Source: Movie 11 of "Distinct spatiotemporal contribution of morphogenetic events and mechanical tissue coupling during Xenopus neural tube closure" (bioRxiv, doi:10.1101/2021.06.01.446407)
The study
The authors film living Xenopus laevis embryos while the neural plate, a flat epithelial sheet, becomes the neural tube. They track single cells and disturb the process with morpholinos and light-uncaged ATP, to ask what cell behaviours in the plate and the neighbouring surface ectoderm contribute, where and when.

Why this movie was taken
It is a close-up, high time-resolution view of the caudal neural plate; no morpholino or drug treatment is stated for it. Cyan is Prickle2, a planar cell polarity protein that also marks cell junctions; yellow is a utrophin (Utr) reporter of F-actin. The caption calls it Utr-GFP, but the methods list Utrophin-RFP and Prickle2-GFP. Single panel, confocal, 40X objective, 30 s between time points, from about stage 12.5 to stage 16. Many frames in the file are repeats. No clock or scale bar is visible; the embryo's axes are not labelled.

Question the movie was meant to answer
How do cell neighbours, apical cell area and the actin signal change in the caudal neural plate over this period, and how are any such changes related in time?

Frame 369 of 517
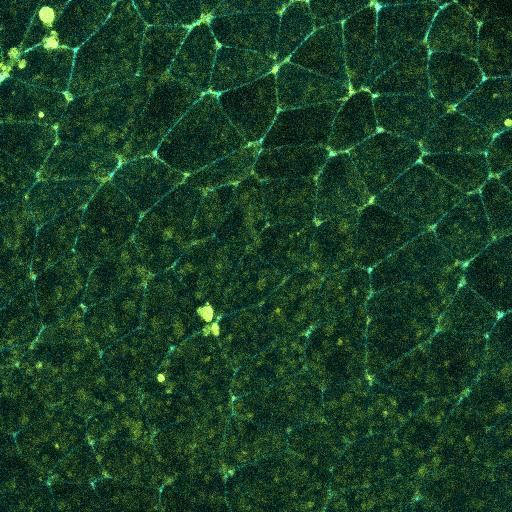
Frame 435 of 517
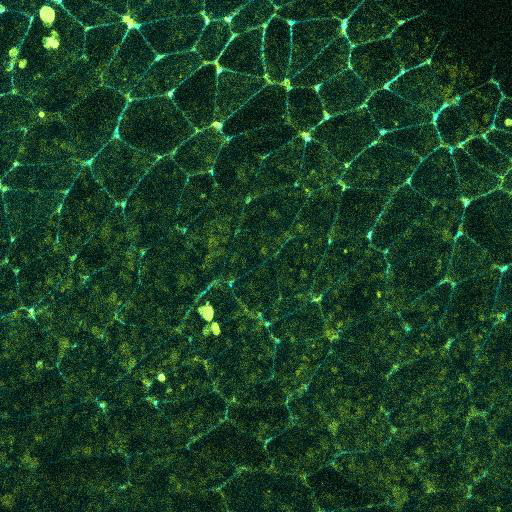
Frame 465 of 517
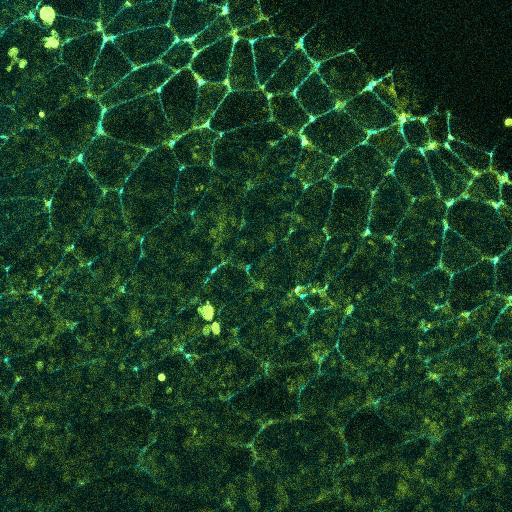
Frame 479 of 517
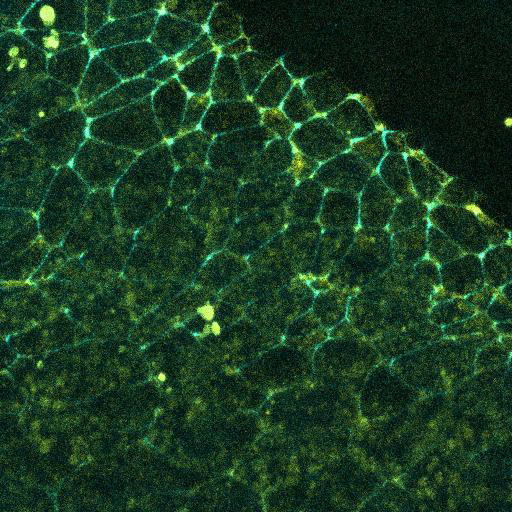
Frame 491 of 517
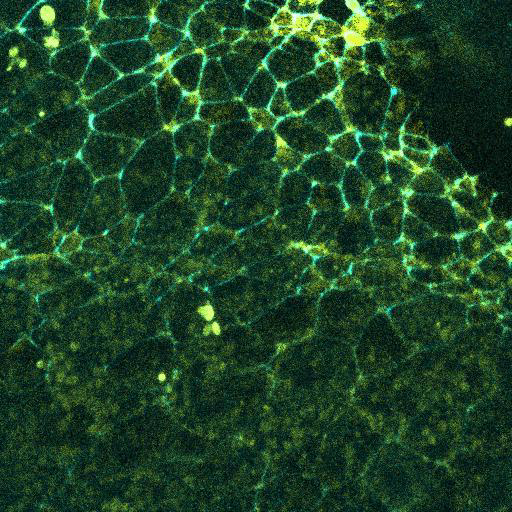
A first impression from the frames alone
One apex shrinks inside a Prickle2-rich junctional ring while its medial F-actin stays low. The cell shrinks between about frames 413 and 465. Its border, especially one arched side, becomes one of the strongest Prickle2 contacts in view, while its medial Utr stays dark. Nearby cells that constrict at 465-479 instead fill with medial Utr. This is not the medial-actin mode described in the notes. It may be a junction-driven, planar-polarised purse-string, or an early step before medial actin arrives. Foreshortening at the curved edge could fake part of the shrinkage and crowd signal onto the rim, but it would not obviously favour one arched side.

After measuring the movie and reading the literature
One shrinking cell, mostly without surface actin
One cell at the curved edge of a closing frog neural plate appears to shrink to about a quarter of its area while actin across its surface stays mostly low, but tilt is uncorrected and its bright polarity-protein sides are ordinary, so a separate junction-driven mechanism is not shown.

Tests that would decide the mechanism could not be run: there is no z-stack to correct tilt, no neutral membrane marker, no myosin reporter and no Prickle2 knockdown. The evidence is one cell among nine measured, in one embryo.

In the closing frog neural plate, cells narrow, exchange neighbours and then shrink their outer faces as actin spreads over them. The first reader saw one dark cell shrink inside a Prickle2-rich border and proposed a junction-driven purse-string.

The shrinkage is there. Apparent area falls from 1373 pixels at frame 412 to 805 at 460 and 464 at 476, and is 384 after the focus jump, at 491. The centre is dark to 460. At 476 medial Utr doubles while medial Prickle2 stays flat, which contradicts 'stays low'. I first took this as the arrival of normal medial actin. Further checks weakened that: the signal is mostly in the half facing the edge (45 against 26), and after refocus the cell is nearly dark again, with a Utr/Prickle2 ratio of 0.73, against 0.69-0.70 in two dark neighbours and 1.06 in actin-filled neighbour B. B's own ratio changed from 1.46 to 1.06 across the focus jump, so focus affects it. A brief actin pulse or an edge effect both remain possible.

The arched side is ordinary. Prickle2 favoured mediolateral junctions at 412 in 6 of 6 cells measured; Utr rose there at least as much as Prickle2 in 5 of 6; total border Prickle2 fell in 5 of 6, including this cell. The paper's Fig 2B shows the same polarity, and Prickle2, Utrophin and myosin are known to gather on shrinking junctions.

Early shrinkage is mostly across the plate edge: 35-39% across and 6-9% along, whichever axis from 25 to 55 degrees is used. Tilt and true mediolateral narrowing both do this. Later both extents fall, which tilt about the edge does not explain. Such dark early shrinkage is common: 7 of 9 cells lost 17-41% of area by 460 with little Utr change. The paper's mean area also falls before its panel with medial actin (Fig 4D', F).

The nearest paper, Baldwin 2022, reports heterogeneous posterior cells with a weak actin-area correlation. What is left as new is one cell's time course: great apparent shrinkage with mostly low medial actin. Whether junctions drive it is untested. My two-phase idea holds to 476 in only 2 of 9 cells and is not claimed.

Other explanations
1. Junction-driven, planar-polarised constriction (about 15%). For: rim Utr and Prickle2 brighten; T is nearly dark at 28% of its starting area. Against: total rim Prickle2 falls, the early loss is one-directional, and a brief medial rise occurs; no myosin or force data.

2. Pulsed medial-actin constriction, the pulse at about 468-479 missed between dark phases (about 30%; can be part of the best explanation). For: the source cites asynchronous medial contractions; Utr rises while both extents fall. Against: the rise is concentrated in the outer half, and focus changes the ratio.

3. Foreshortening alone (about 10%). For: early loss is nearly all across the edge. Against: extent along the edge falls about 26% by 476 (41 to 30 px).

4. Squeezing by neighbours such as B, which gains medial Utr (+52% by 460) (about 15% as contributor). No force data.

5. Division or new border: rejected; the dim right border is present from about 404.

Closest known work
Nearest: PMC9010020 (opened passages), Baldwin 2022. Medial and junctional actin generally rise as area falls, but posterior cells are more heterogeneous and their actin-area correlation is much weaker. Same: an individual posterior cell whose area and medial actin are loosely linked. Differs: X. tropicalis, LifeAct, many cells, no Prickle2.

PMC6115189 (opened passages), Butler and Wallingford 2018. Prickle2 is enriched on ML and shrinking junctions, with myosin and Utrophin, beyond a membrane-marker control. Explains the bright arched side. Differs: intercalation stage.

PMC10733383 (opened passages): isotropically constricting cells beside AP-elongated cells; short ML junctions rich in F-actin.

PMC9340557 (opened passages): peer-reviewed version of the source.

PMC12381922 (opened passages): Diversin at junctions next to constricting cells; different protein.

PMC4365487 (abstract only): Shroom3, PCP and myosin in mouse.

Left as new: only the single-cell time course in 1 of 9 cells.

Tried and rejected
My first reading, that medial actin 'floods in' and ordinary medial-actin constriction follows, was dropped: the rise sits in the outer half and is nearly gone after refocus. The two-phase rule was also not kept. Medial Utr change v AP shortening gives Spearman -0.51, p=0.03 over 18 non-independent intervals but p=0.21 per cell (n=9); v ML, p=0.34 and 0.19. Cell H shortened along AP by 18% to 460, and E by 12% from 460 to 476, without a Utr rise. Narrowing across the edge exceeds that along it by at least 10 points at all four tested axes in only 3 of 9 cells (T, D, G); A, E and F depend on the axis chosen. The first watersheds leaked, whole-field segmentation split noise (target row at 404-476 only used as cross-check; its 492 row is another cell), and one threshold failed. Identical consecutive frames were not found. Saturation is small: green about 0.2% of pixels at 441-479.

